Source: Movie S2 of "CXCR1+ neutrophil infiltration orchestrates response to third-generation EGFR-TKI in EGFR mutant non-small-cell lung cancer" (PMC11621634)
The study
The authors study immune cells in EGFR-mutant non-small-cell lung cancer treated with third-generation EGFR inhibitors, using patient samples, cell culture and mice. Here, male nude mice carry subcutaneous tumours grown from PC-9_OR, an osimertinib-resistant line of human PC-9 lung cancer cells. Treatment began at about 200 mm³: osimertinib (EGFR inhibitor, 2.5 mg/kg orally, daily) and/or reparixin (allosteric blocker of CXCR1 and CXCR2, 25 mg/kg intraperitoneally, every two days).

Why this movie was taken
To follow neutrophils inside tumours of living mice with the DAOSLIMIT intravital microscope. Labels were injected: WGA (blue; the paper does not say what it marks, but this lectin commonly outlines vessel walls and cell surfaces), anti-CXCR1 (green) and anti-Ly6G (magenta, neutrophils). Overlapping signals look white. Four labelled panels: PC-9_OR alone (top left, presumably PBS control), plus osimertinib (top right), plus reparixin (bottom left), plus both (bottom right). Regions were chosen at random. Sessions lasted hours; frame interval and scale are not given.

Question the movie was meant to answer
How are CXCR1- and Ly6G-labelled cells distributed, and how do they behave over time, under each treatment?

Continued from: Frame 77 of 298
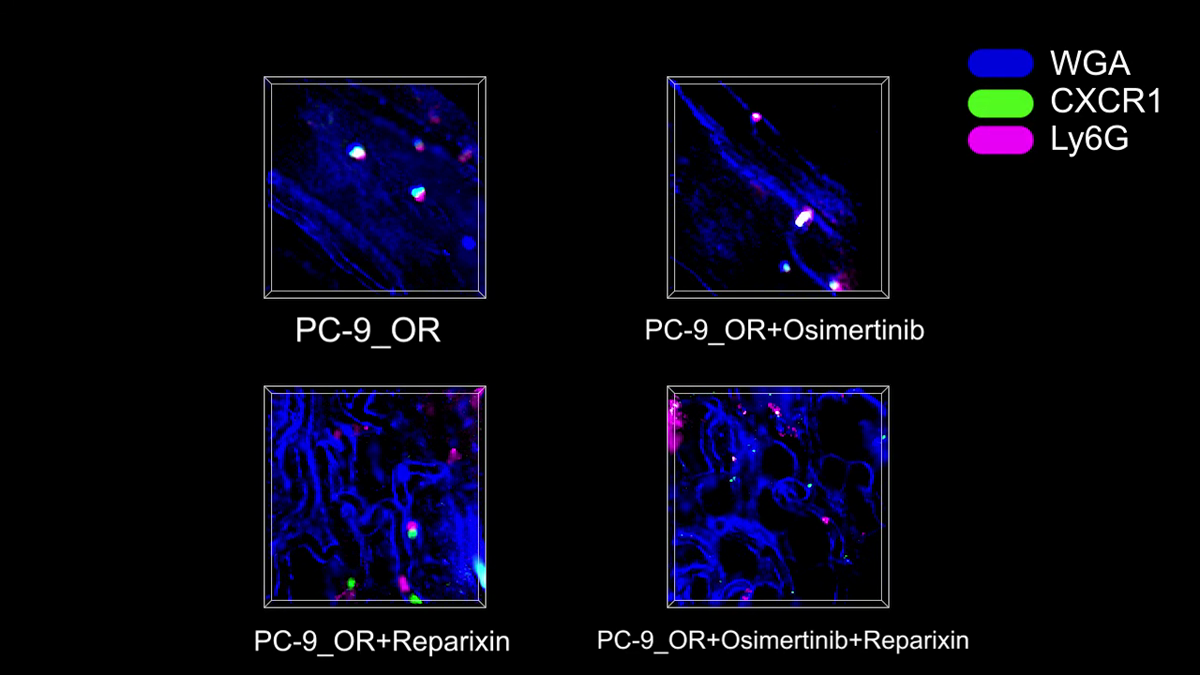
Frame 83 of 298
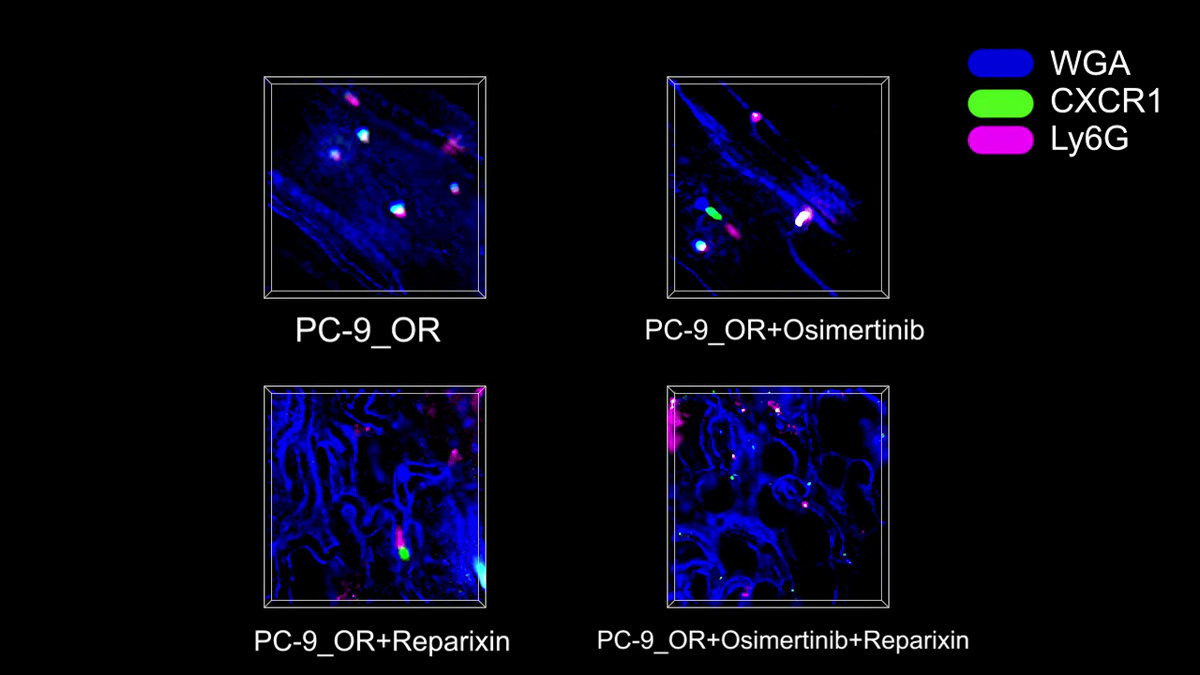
Cells in the osimertinib tumour now appear to travel at very different speeds. Bodies bearing WGA, CXCR1 and Ly6G lie in a row parallel to the main strand, the last two stretched along it. This is probably one neutrophil carried quickly enough to move between channel exposures, although three separate cells remain possible. A nearby cell keeps its labels together, so it is probably slower. The free cells near the branch have left, while the anchored mass and thin-strand cell remain, so retention is local.

In the untreated tumour, two double-labelled cells seem to make similar steps parallel to the strands, with two more entering behind, still fitting slow carriage. The other bright cell is not clearly traceable.

Under reparixin alone, the burst clears to one CXCR1/Ly6G body with Ly6G stretched along a limb of the vessel-like outlines. The stretch points back along that limb relative to the earlier burst, so it is probably a new passer rather than a remaining cell. With both drugs, the Ly6G body takes another step of about two cell diameters along the same curved WGA outline; crawling or slow carriage could explain this, while most specks stay lodged.

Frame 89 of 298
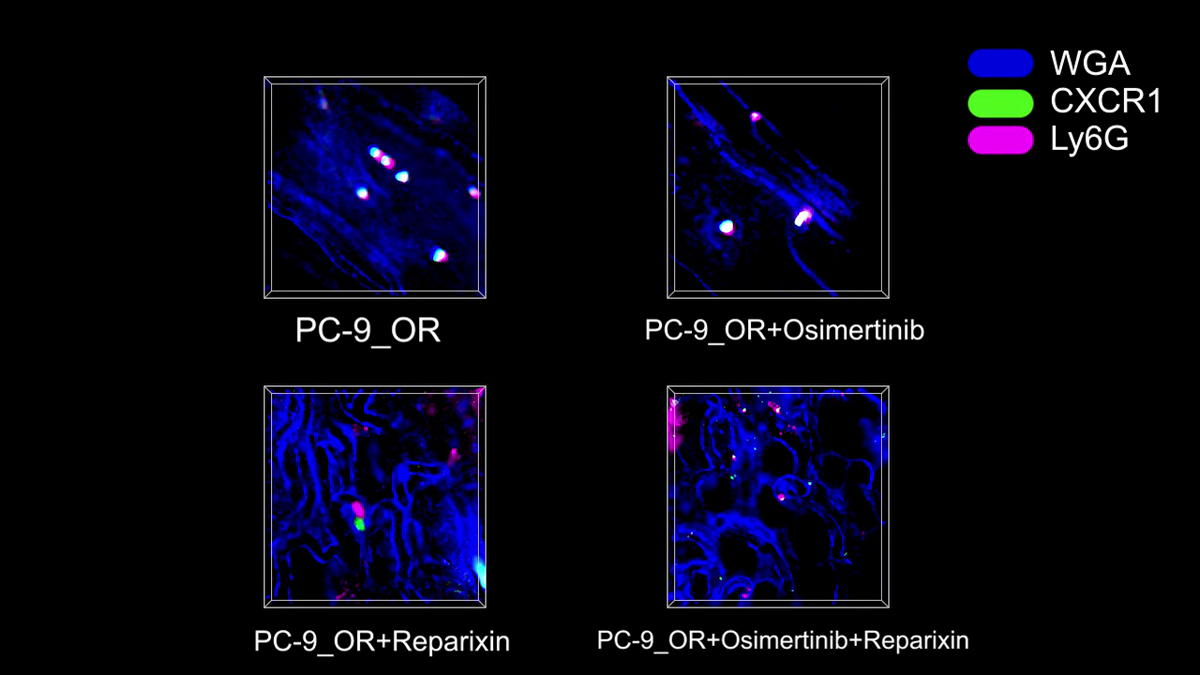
Slow carriage still best explains the untreated tumour. Two double-labelled cells seem to make nearly equal steps parallel to the WGA-lined strands, while other cells enter behind, two of them almost touching. Ly6G sits slightly ahead of WGA and CXCR1 along this path in most cells, as expected if each cell drifts between channel exposures. The close pair could be loosely attached or just travelling together.

Under osimertinib, the WGA/CXCR1/Ly6G row clears in one step, so it was moving material, whether one fast cell or three. One double-labelled cell with its labels together lies nearby, either the slower cell displaced or a new arrival. The anchored mass and thin-strand cell stay.

Under reparixin alone, a CXCR1/Ly6G pair occupies a new site among the vessel-like outlines with much the same offset, probably a moved or successor cell. With both drugs, the small Ly6G body seems to take another short step along a WGA outline, making slow crawling or drift more likely than lodging; most specks remain lodged.

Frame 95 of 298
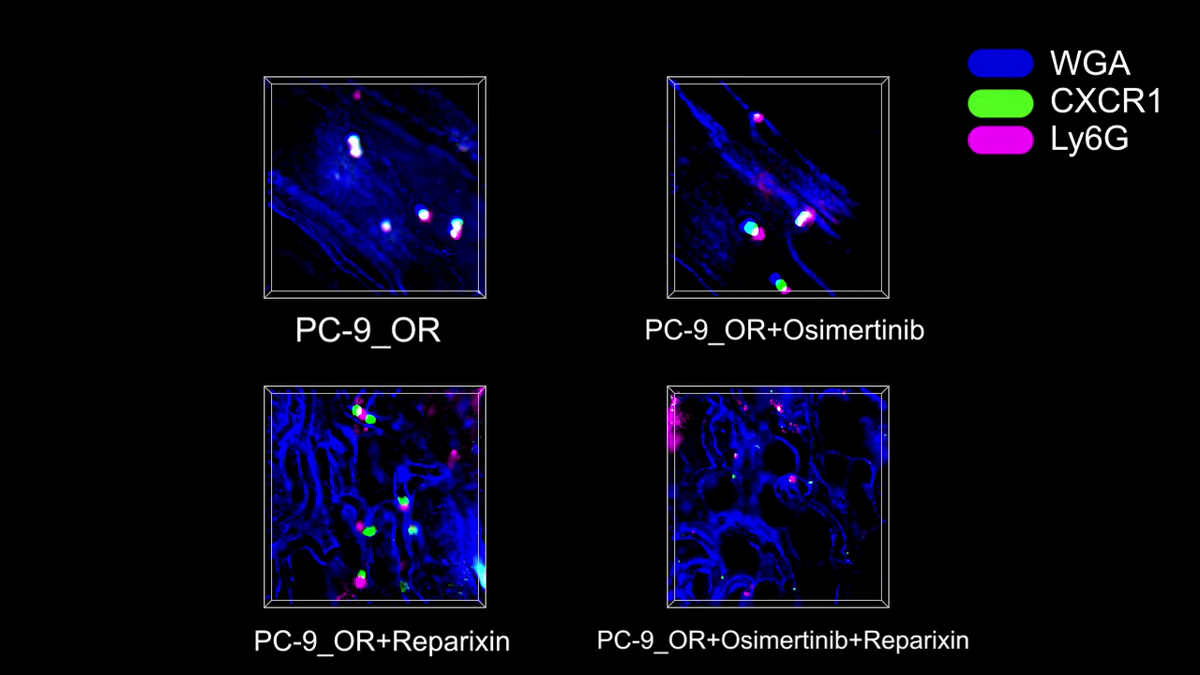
Reparixin alone again lets CXCR1-bearing cells into the tumour. In one recorded step, the single pair gives way to about five CXCR1/Ly6G bodies spread among the WGA outlines. Ly6G lies beside, below or between the CXCR1 signals, fitting cells moving through differently oriented channels or touching neighbours. The pair near the old site has a rotated offset, so it may be a moved cell or a successor.

Under osimertinib, a new body shows WGA, CXCR1 and Ly6G in order along the strand's direction, probably one neutrophil moving between exposures. The nearby cell has shifted toward the branch, and its labels are now separated. Faint Ly6G appears on the main strand; the mass and thin-strand cell stay.

In the untreated tumour, at least two cells fit similar downstream steps, but the close pair cannot be matched securely: it may have separated or passed a neighbour, so carriage may not be uniform.

With both drugs, the small Ly6G body takes another short step near a WGA outline, fitting crawling or drift.

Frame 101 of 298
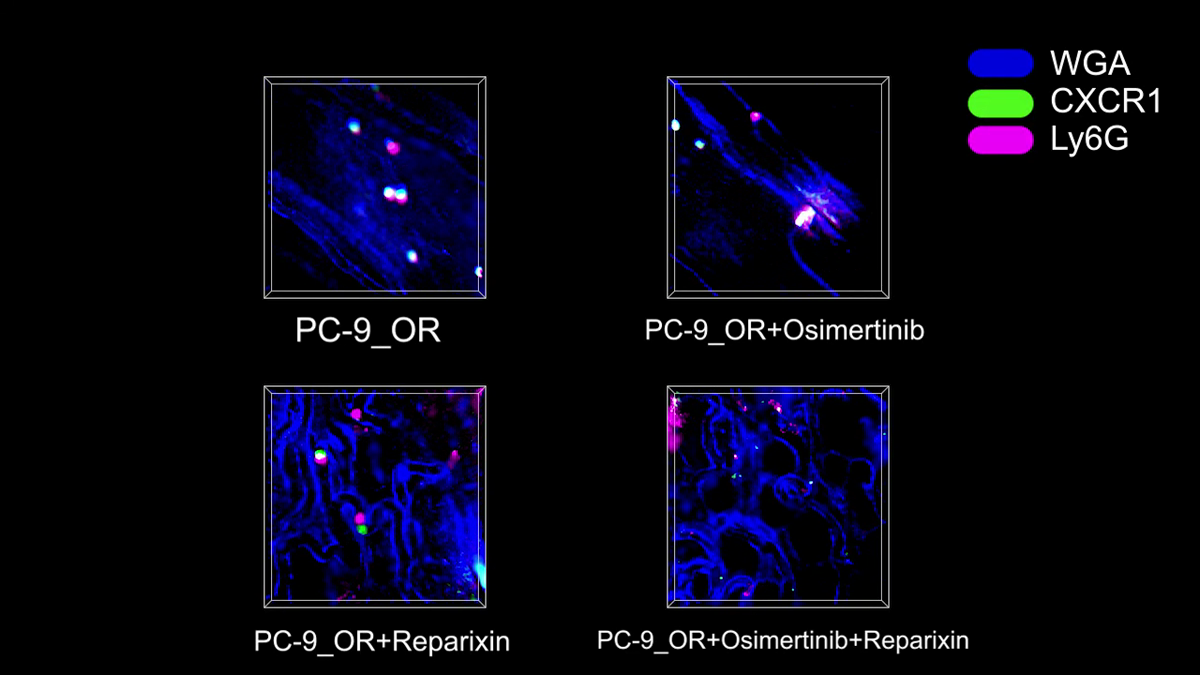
Slow carriage in the untreated tumour now looks uneven rather than uniform. In one recorded step, most double-labelled cells can be matched to sites farther along the WGA-lined strands in a common direction, but by different distances, as expected in flow that is faster in some paths or depths. The close pair probably travels together and turns from end-to-end to side-by-side, fitting a tumbling doublet, although two unrelated cells could produce the same picture.

Under osimertinib, the displaced-label row and the nearby cell clear, while two small double-labelled bodies enter at the margin. Granular Ly6G and CXCR1 now fill the strand beside the anchored mass, where fainter Ly6G lay upstream before. The patch has moved about as far as a free cell does in one step, so it may be a cell carried beneath the strand and blurred by it. The mass and thin-strand cell stay.

Under reparixin alone, the burst thins. One CXCR1/Ly6G pair lies near an earlier site with its offset turned, as it would be for a cell farther round a looped channel or for a successor there.

With both drugs, the mostly Ly6G-labelled body dims to a faint trace a little farther round the WGA loop, probably passing out of the sampled depth; most specks stay lodged.

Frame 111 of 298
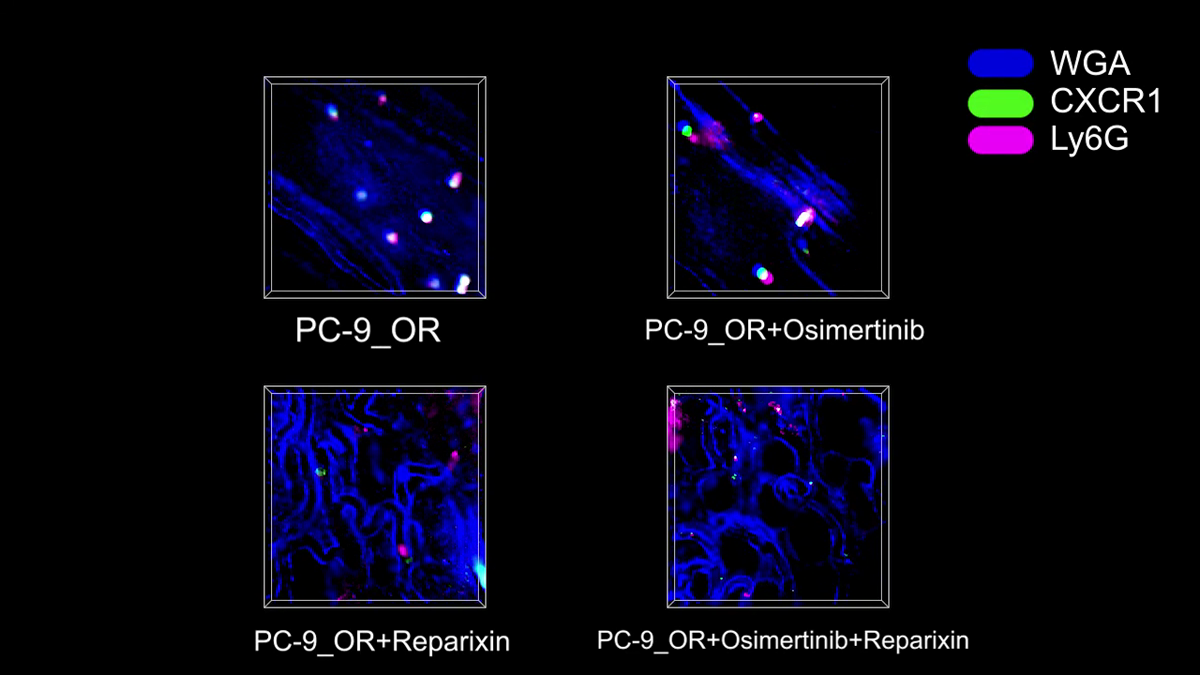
Flow carries the untreated tumour's cells in an orderly stream. Over two recorded steps, most double-labelled cells can be matched to sites progressively downstream, parallel to the WGA-lined strands, with somewhat unequal step lengths. The close pair probably stays together throughout, turning from side-by-side to end-to-end. This strengthens the idea of an attached, tumbling doublet over a chance crossing.

Under osimertinib, two free bodies appear with WGA, CXCR1 and Ly6G spread in that order along the strand's direction. In the next step, one probably moves the same way, keeping its label order. A small WGA/CXCR1 body on the branch may be the other, now past the mass. This supports motion between channel exposures as the cause of the spread. Granular signal beside the mass clears, leaving it compact, while fresh granular Ly6G builds upstream; the thin-strand cell stays.

Under reparixin alone, the earlier pairs clear and one CXCR1/Ly6G pair passes, leaving a weak CXCR1 remnant and another Ly6G body with faint CXCR1. With both drugs, lodged specks persist without a clear visitor.

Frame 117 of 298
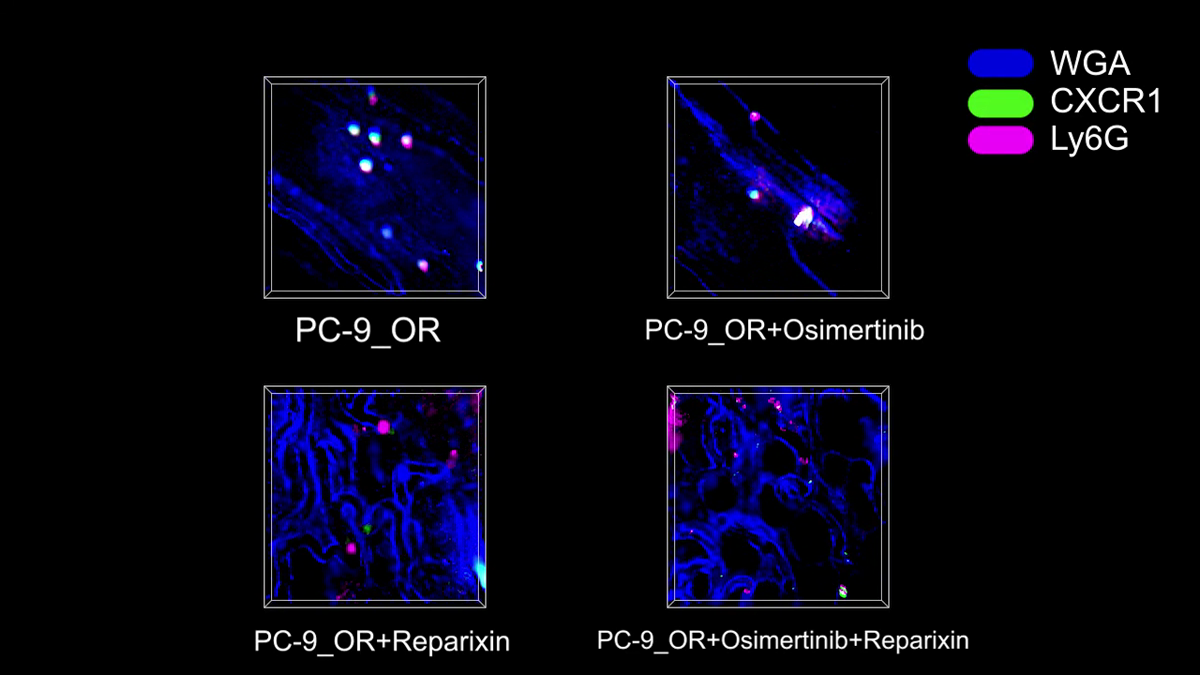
Flow now carries fresh neutrophils into the untreated tumour as older ones leave. In one recorded step the tumbling doublet exits, at least three bodies, including one bearing WGA alone, fit downstream steps of unequal length, and a loose cluster of double-labelled cells gathers upstream. Its members are partly new arrivals, so supply comes in bursts.

Under osimertinib, granular Ly6G that had built up at the head of the strand clears and reappears midway and around the anchored mass, as expected if cells move down beneath the strand at the pace of the free cells. A cell beside the strand, its labels less spread, may be the upstream cell now farther along, or a newcomer. The other free cell and the branch body are gone; the thin-strand cell stays.

Under reparixin alone, the passing pair gives way to two Ly6G-bright bodies with separated CXCR1, oriented differently, again fitting continued entry. With both drugs, a cell-sized CXCR1/Ly6G body appears at the margin where the earlier visitor entered, probably a second neutrophil. A small Ly6G body also emerges near a WGA ring, just beyond the loop where that earlier visitor faded, and is plausibly the same cell; most specks stay lodged.

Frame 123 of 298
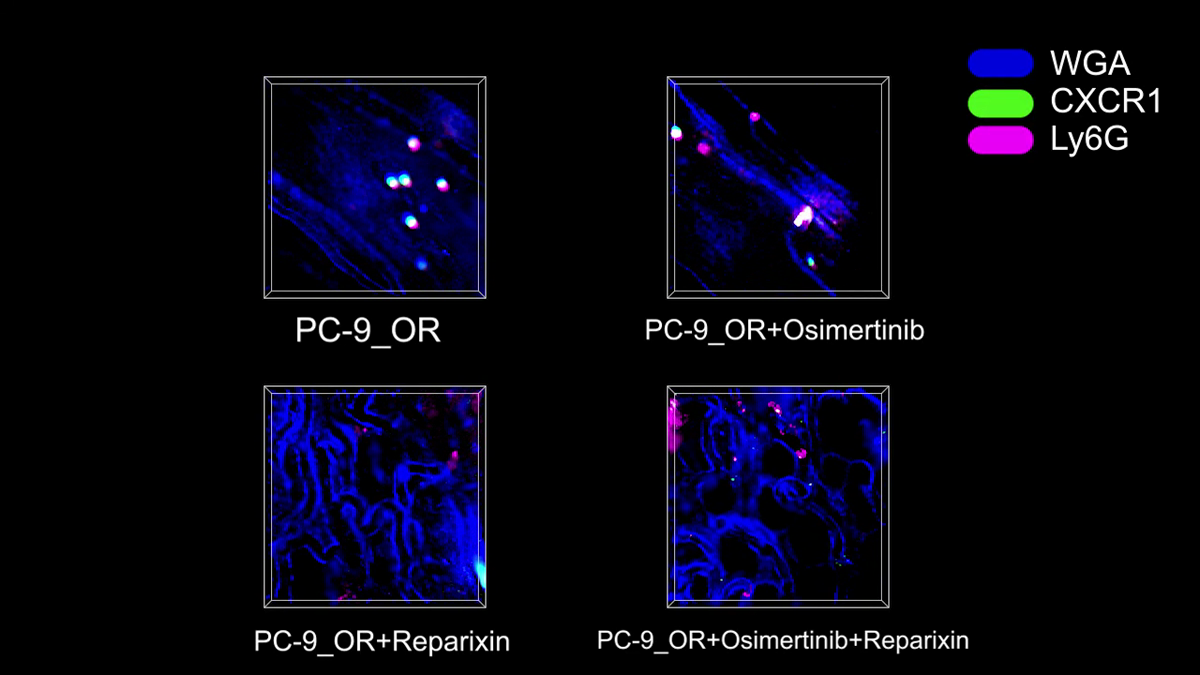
Flow carries the untreated tumour's loose neutrophil cluster downstream almost as a unit. In one recorded step, all five double-labelled cells and a small WGA-only body can be matched to sites farther along in nearly the same direction. The trailing cell has almost caught its neighbour, while the cell nearest the WGA-lined strands appears to travel farthest, fitting uneven flow. Close pairs can therefore form simply by catching up, so contact alone does not show adhesion. No new group follows, which again suggests bursts of supply.

Under osimertinib, a double-labelled body lies on the branch beyond the anchored mass, plausibly the strand-side cell after passing it. Upstream, a WGA/CXCR1-rich body and a Ly6G-rich one enter, either two cells or one caught while moving. The mass and thin-strand cell stay.

Under reparixin alone, both separated pairs clear without replacement, but a small Ly6G body near the margin remains, probably lodged. With both drugs, the compact lower body is replaced by dim specks at the point on its path where the first visitor also dimmed, so it may be passing out of the sampled depth. The Ly6G body brightens and creeps about one cell diameter along the rim of the WGA ring.

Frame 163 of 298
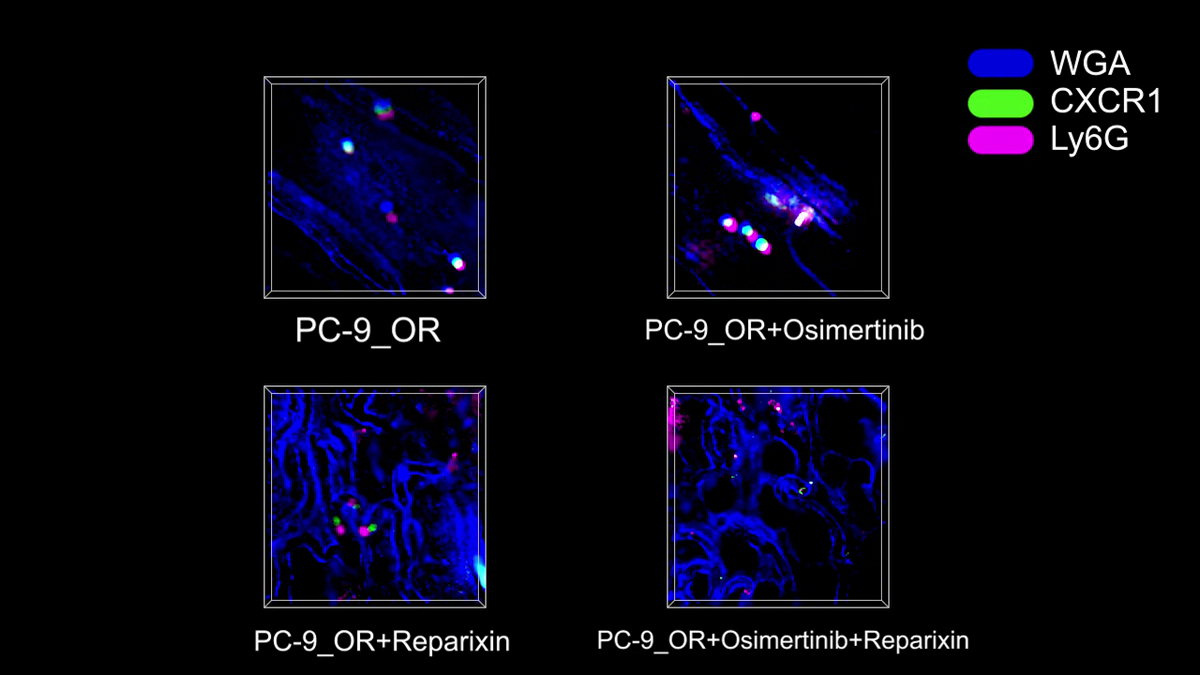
Two cell-sized bodies in the combination-treated tumour now move along one shared track rather than lodging. A CXCR1/Ly6G body follows the curved double WGA outline and the loop beyond it by about two cell diameters per recorded state, retracing the first visitor's path at almost the same pace, and is last seen there as a CXCR1-rich crescent. The earlier Ly6G body creeps around the ring's rim by less than one diameter per state, then breaks into spots among lodged specks. A pace set by place rather than by cell fits slow carriage in a narrow winding vessel, though crawling on its wall remains possible.

Under osimertinib, cells probably share one lane: they pass successively from beside the strand, past the anchored mass, to the branch and out, supporting the route I guessed earlier. Granular signal travels down the strand, reaches the mass and spreads beyond it, without evident holdup. Three cells now follow in a row; the mass and thin-strand cell remain.

Under reparixin alone, one site empties, then regains a CXCR1/Ly6G pair with the same orientation, fitting successive cells moving through a fixed channel; three bodies now cluster elsewhere. The untreated tumour exchanges its whole cluster for new arrivals following similar downstream paths.

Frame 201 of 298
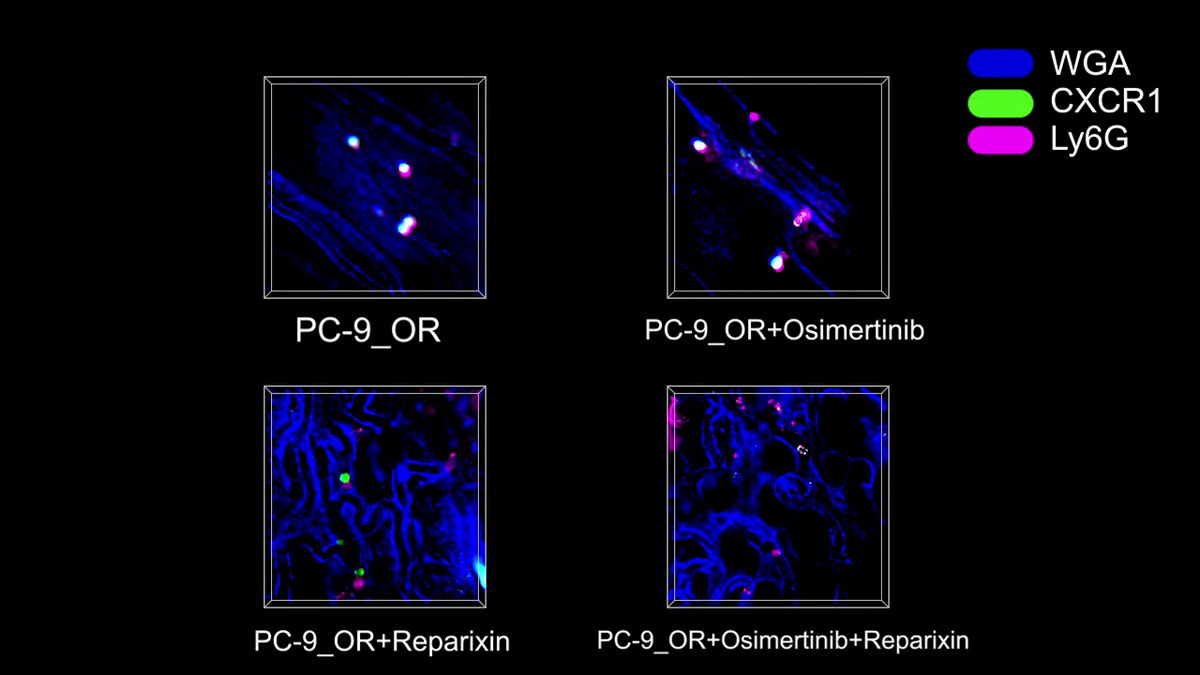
Neutrophil-like cells keep entering the combination-treated tumour one at a time. A CXCR1/Ly6G body advances about two cell diameters per recorded state along the rim of a ring-shaped WGA outline and is gone; a smaller Ly6G body then lies on that path, probably a successor following it. Beside another ring, a body labelled mainly at its rim emerges beyond the loop where the previous crescent faded, and creeps along by less than a cell diameter per state. It is probably the same cell, now slow and perhaps partly adherent.

Under osimertinib, groups of free cells come and go while the anchored mass persists. As its CXCR1 signal dims, it resolves into small hollow loops within a Ly6G-bright area about twice that of a passing cell, as expected from surface antibodies on one or a few held cells, so "mass" probably overstated its size. Granular Ly6G again reaches it, then appears beyond.

Under reparixin alone, empty periods alternate with bursts of separated CXCR1/Ly6G bodies: entry is intermittent, not abolished. In the untreated tumour, a touching pair, a neighbour and a faint WGA body make similar downstream steps, supporting flow.

